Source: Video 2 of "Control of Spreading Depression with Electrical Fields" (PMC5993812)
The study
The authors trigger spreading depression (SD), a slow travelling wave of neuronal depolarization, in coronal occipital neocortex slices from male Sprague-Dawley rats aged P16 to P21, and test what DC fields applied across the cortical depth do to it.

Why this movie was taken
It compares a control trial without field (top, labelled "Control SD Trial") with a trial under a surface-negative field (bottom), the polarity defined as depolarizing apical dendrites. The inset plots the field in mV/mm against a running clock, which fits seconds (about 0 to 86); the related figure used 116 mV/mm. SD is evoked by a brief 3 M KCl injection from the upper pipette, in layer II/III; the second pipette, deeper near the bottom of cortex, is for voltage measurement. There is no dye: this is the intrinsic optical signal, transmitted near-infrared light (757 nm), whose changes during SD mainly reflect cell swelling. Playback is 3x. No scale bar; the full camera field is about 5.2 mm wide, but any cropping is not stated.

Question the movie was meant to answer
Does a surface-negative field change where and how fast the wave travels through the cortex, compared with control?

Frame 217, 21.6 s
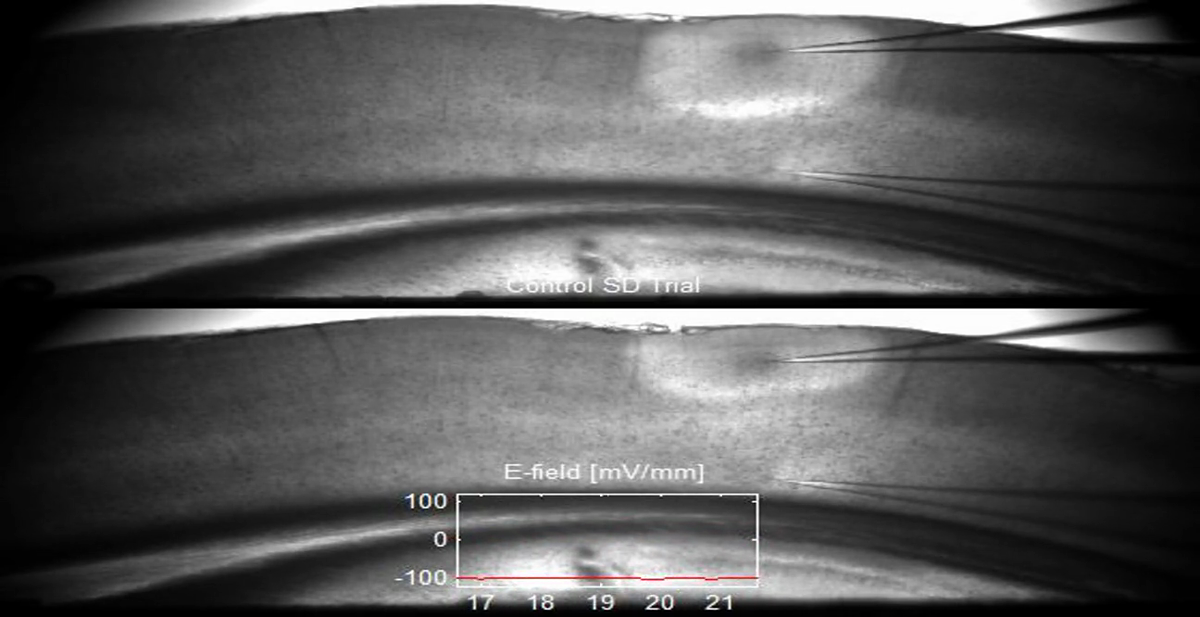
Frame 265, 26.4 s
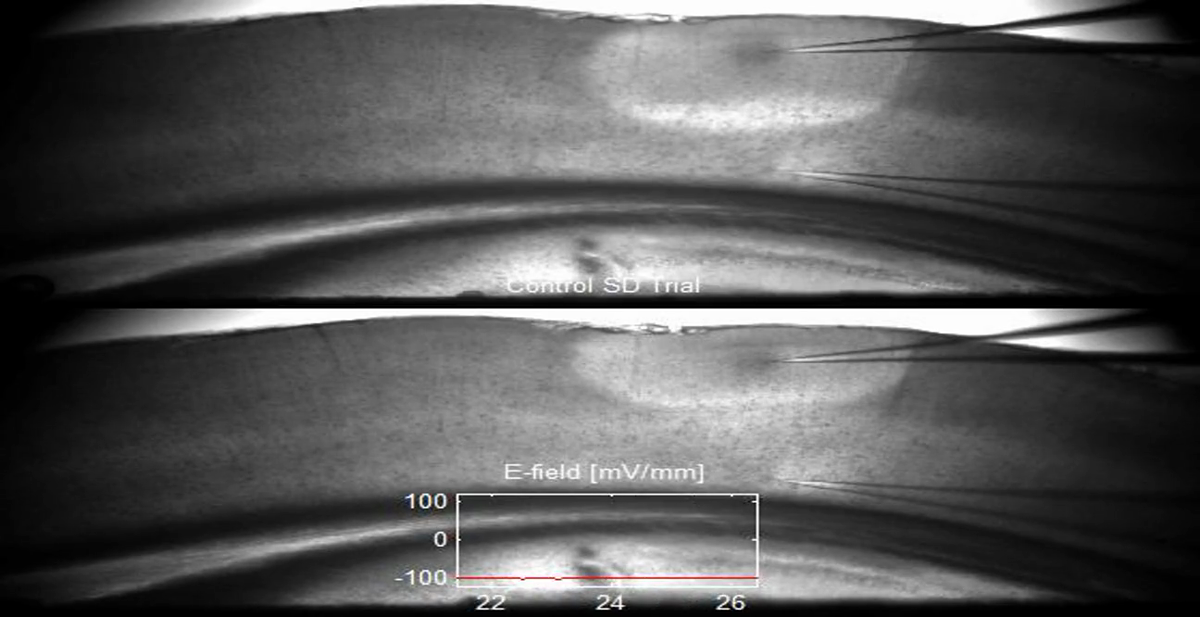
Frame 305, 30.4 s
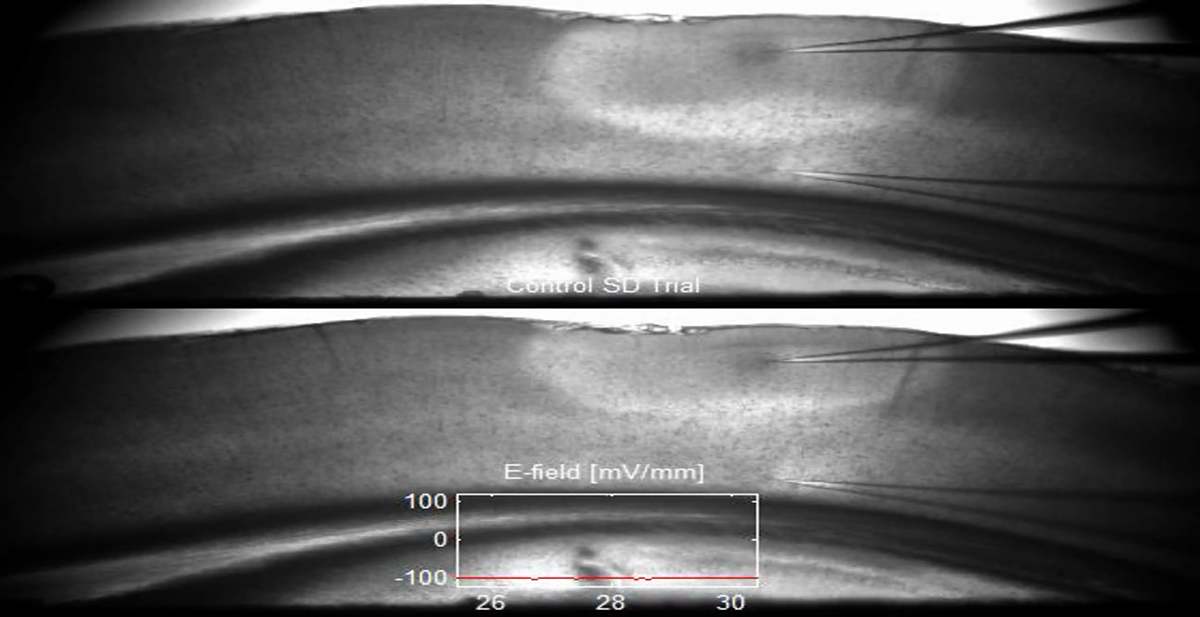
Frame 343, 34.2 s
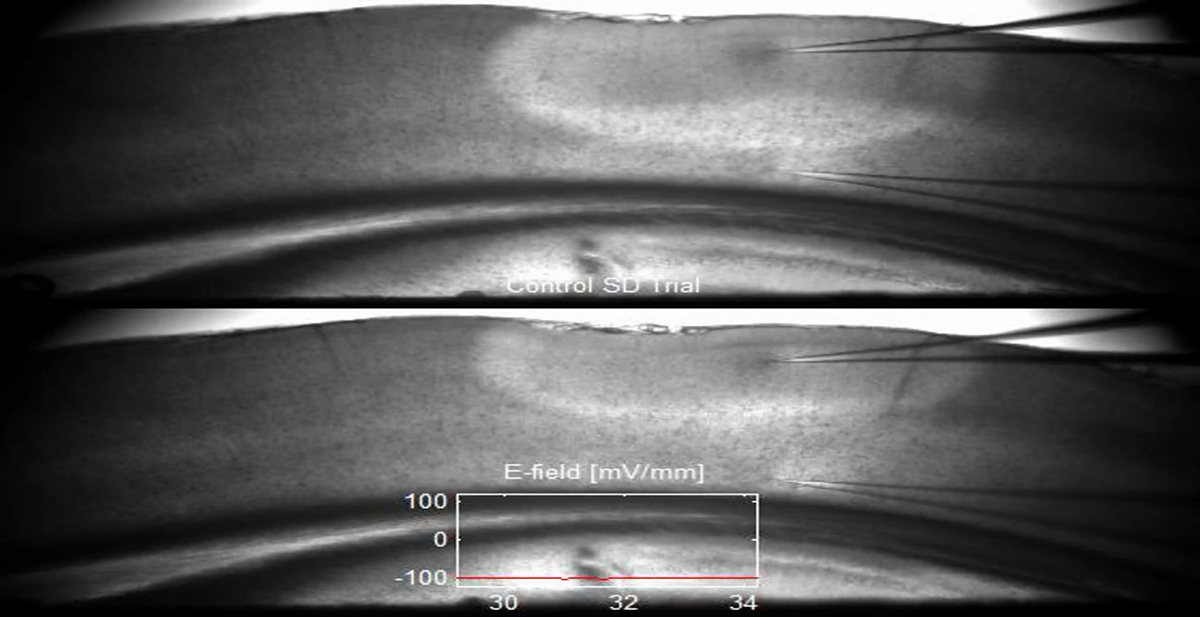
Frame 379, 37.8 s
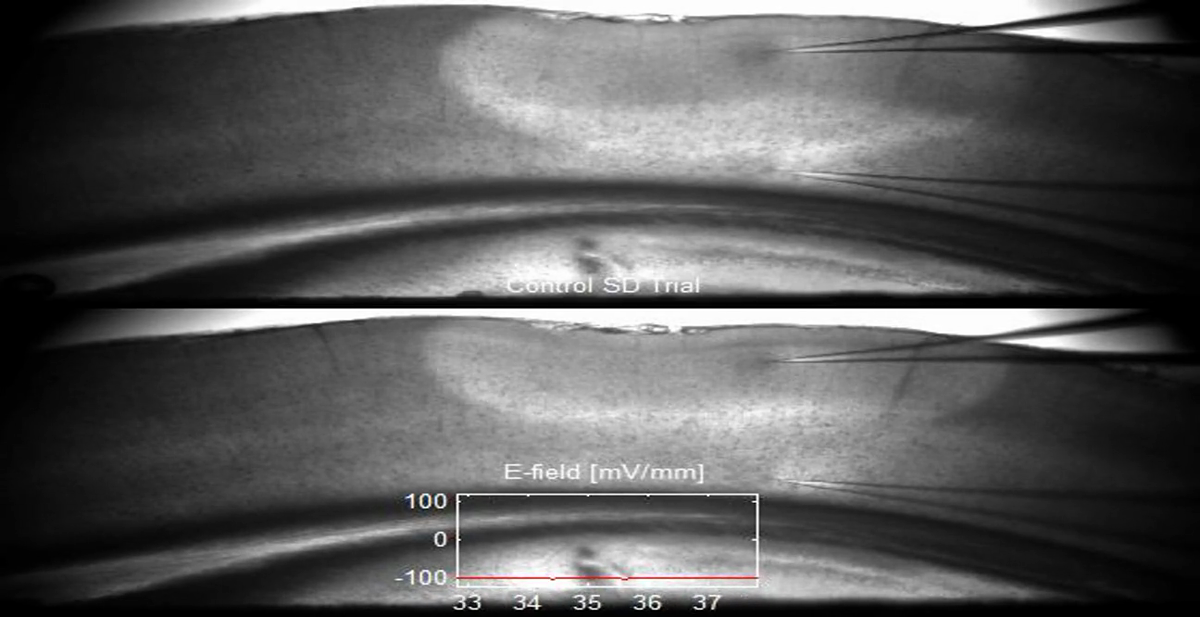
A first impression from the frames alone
The field stops SD at about the depth where control SD already hesitates, so the field may deepen an existing laminar weak point. Seen: in control the wave falls from the injection depth to about three-fifths of cortex by 21.6 s. It then needs about 20 s more to cover the remaining two-fifths, although its lateral front is speeding up over that time. The slowing begins around a layer that was already paler at rest and brightens strongly as it is invaded (19.6 to 27 s). The field wave's lower boundary settles at a little over half depth, close to that same layer, and its late pale rim appears to follow the resting pale stripe sideways. Inference: cells around a layer border (perhaps IV/V, not identified here) may have a higher SD threshold or stronger K+ clearance, and a modest polarization turns slowing into failure. The alternative is that the stall depth is set only by where polarization changes sign along pyramidal cells. The two predict different things: a fixed layer, or a depth that moves smoothly with field strength.

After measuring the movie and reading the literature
Deep cortex resists the wave without a field
In rat brain slices the wave slows as it sinks into deeper cortex, and in one of two no-field control trials it stopped partway by itself, so a surface-negative field may worsen a weakness that deep cortex already has, without any sign of one fixed blocking layer.

Spreading depression runs most easily in upper cortex. The first reader saw the control wave hesitate at mid-depth and the wave under a surface-negative field stop at about that depth, and proposed one weak layer that the field deepens.

The deciding tests, graded negative fields, layer staining and deep voltage, cannot be done from these movies. What follows rests on two slices and four trials.

The timing is right. The control front reaches about 0.63 of cortical depth at 22 s and takes about 24 s more to near white matter, while its sideways front speeds up. Under the field the lower boundary settles at 0.54-0.55 below the injection and stays. A pale resting stripe peaks at 0.60.

One fixed layer at the stripe does not fit. Local slowing there is 7% or less in three of three column blocks; the control slowing instead bends at 0.35-0.40. The field boundary deepens from 0.54 to 0.76 leftward and to 0.65 rightward, leaving the stripe by about 30 px on the left, though running closer to it on the right.

A broader version survives. Descent slows in three of three field-free descents. In one of two no-field controls, Video 1, the wave stops by itself at 0.69-0.91 of depth. In the one surface-negative trial the speed ratio to control falls from 1.10 near the surface through 1 at a quarter depth to 0.19 at three-quarters. Under the injection it is 0.39-0.43 at 0.45-0.50 depth, whereas repeating the wave without a field, in Video 1, gives 0.94-0.96.

The opposite polarity is weaker evidence. In Video 1's second trial the field came on at 44.5-44.8 s, descent then rose in five of seven columns, and the wave reached white matter. But this trial was already 1.18-1.34 times faster than control at 0.70-0.75 depth in windows ending before or at field onset, so trial order may account for part of the rescue.

My reading, at about 60%, is that deep cortex carries the wave less well and the field adds a bias that grows with depth. The cause is untested.

The paper reports the confinement and the lag of deep layers, and Fig 2b plots both; images of Figs S1-S3 could not be opened. Superficial-only waves with variable stop depth are known in rats in vivo, nearest in PMC5742611. What is left is the depth profile of the field effect, the shape of the boundary, and a no-field stop that the paper does not mention.

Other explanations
Fixed laminar weak point near the stripe (reader's idea), ~12%. For: stall close to the stripe under the injection; in vivo reports of a barrier near the superficial/deep border. Against: local slowing at 0.60 is 7% or less, stall crosses the stripe laterally, stall fractions differ between slices. A bend at 0.35-0.40 leaves room for a laminar influence elsewhere.
Stall set only by where polarization changes sign, ~10%. For: steady ratio crossing 1. Against: crossing (~0.25) is far above the stall (0.54-0.76); 1 of 2 controls stops with no field.
Trial order or slice condition. As sole cause of the Video 2 stall ~8%: the paper says repeat SDs get faster, and the field-free Video 1 ratio is ~0.95. As contributor to the Video 1 rescue ~50%: second trial already faster at 0.70-0.75. As cause of the incomplete Video 1 control ~40%: one slice only.
Field non-uniformity or tilt to curved cortex, as contributor to the lateral change in stall depth, ~35%. For: stall deepens on both sides of x~740; electrodes 4.37 mm long. Against: the no-field stall also varies along the slice.
Distance from KCl or front curvature as main cause of slowing, ~15%. For: descent fastest near the pipette. Against: lateral front does not slow; slowing also seen away from the injection.
Optical artefact, <5%: drift small, dF/F used, deep signal ~25% in fully invaded trials of both slices. SD without an optical signal in deep Video 1 control cannot be excluded without voltage.

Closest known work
Nearest: PMC5742611 (opened): rat visual and barrel cortex in vivo; SD starts in L2/3, descends more slowly, and recurrent SDs under continuous KCl abort at variable infragranular depth (mean 1120 um), a kind of barrier at 800-1200 um. Same: superficial-only SD and variable stop depth with no field. Differs: in vivo electrodes, recurrent SD, no field.
PMC10676372 (opened): partial superficial SDs in vivo, range of stop depths; cites Richter and Lehmenkuhler 1993. Differs: no polarization.
PMC5736969 (opened): anoxic depolarization prefers L4 in slices, opposite to a resistant L4, but OGD-triggered.
PMC5993812 (source, opened): field confinement itself.
Left as new: the stall boundary along a slice, the depth profile of the field/control speed ratio, and a no-field stop in this slice preparation. No open-access paper found with these (searches 17, 18, 20, 21, 28, 29).

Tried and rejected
Steepest spatial edge as stall marker was unstable; replaced by the deepest point with a fast 6 s rise, which does see full invasion (0.98-0.99 in Video 2 control, 0.94-0.99 in Video 1 field). Column descent away from the injection mixes sideways arrival with descent, so normal speed from arrival-time gradients was used, with a vertical stretch of 1.9 estimated from Fig 2b. Early 8% contours (6% in Video 1) were noisy below the Video 1 wave and not used. Stripe picks are noisy where stripes run in parallel. Rates above ~0.45 depth in Video 1 are unreliable near the KCl spot. My first version called the slowing smooth throughout: a two-slope fit with a bend at 0.35-0.40 does better, so that word was withdrawn. My first version also treated the two Video 1 trials as equal before the field: at 0.70-0.75 they are not. Bootstrap intervals on the speed ratio resample columns of one slice and say nothing about other slices.

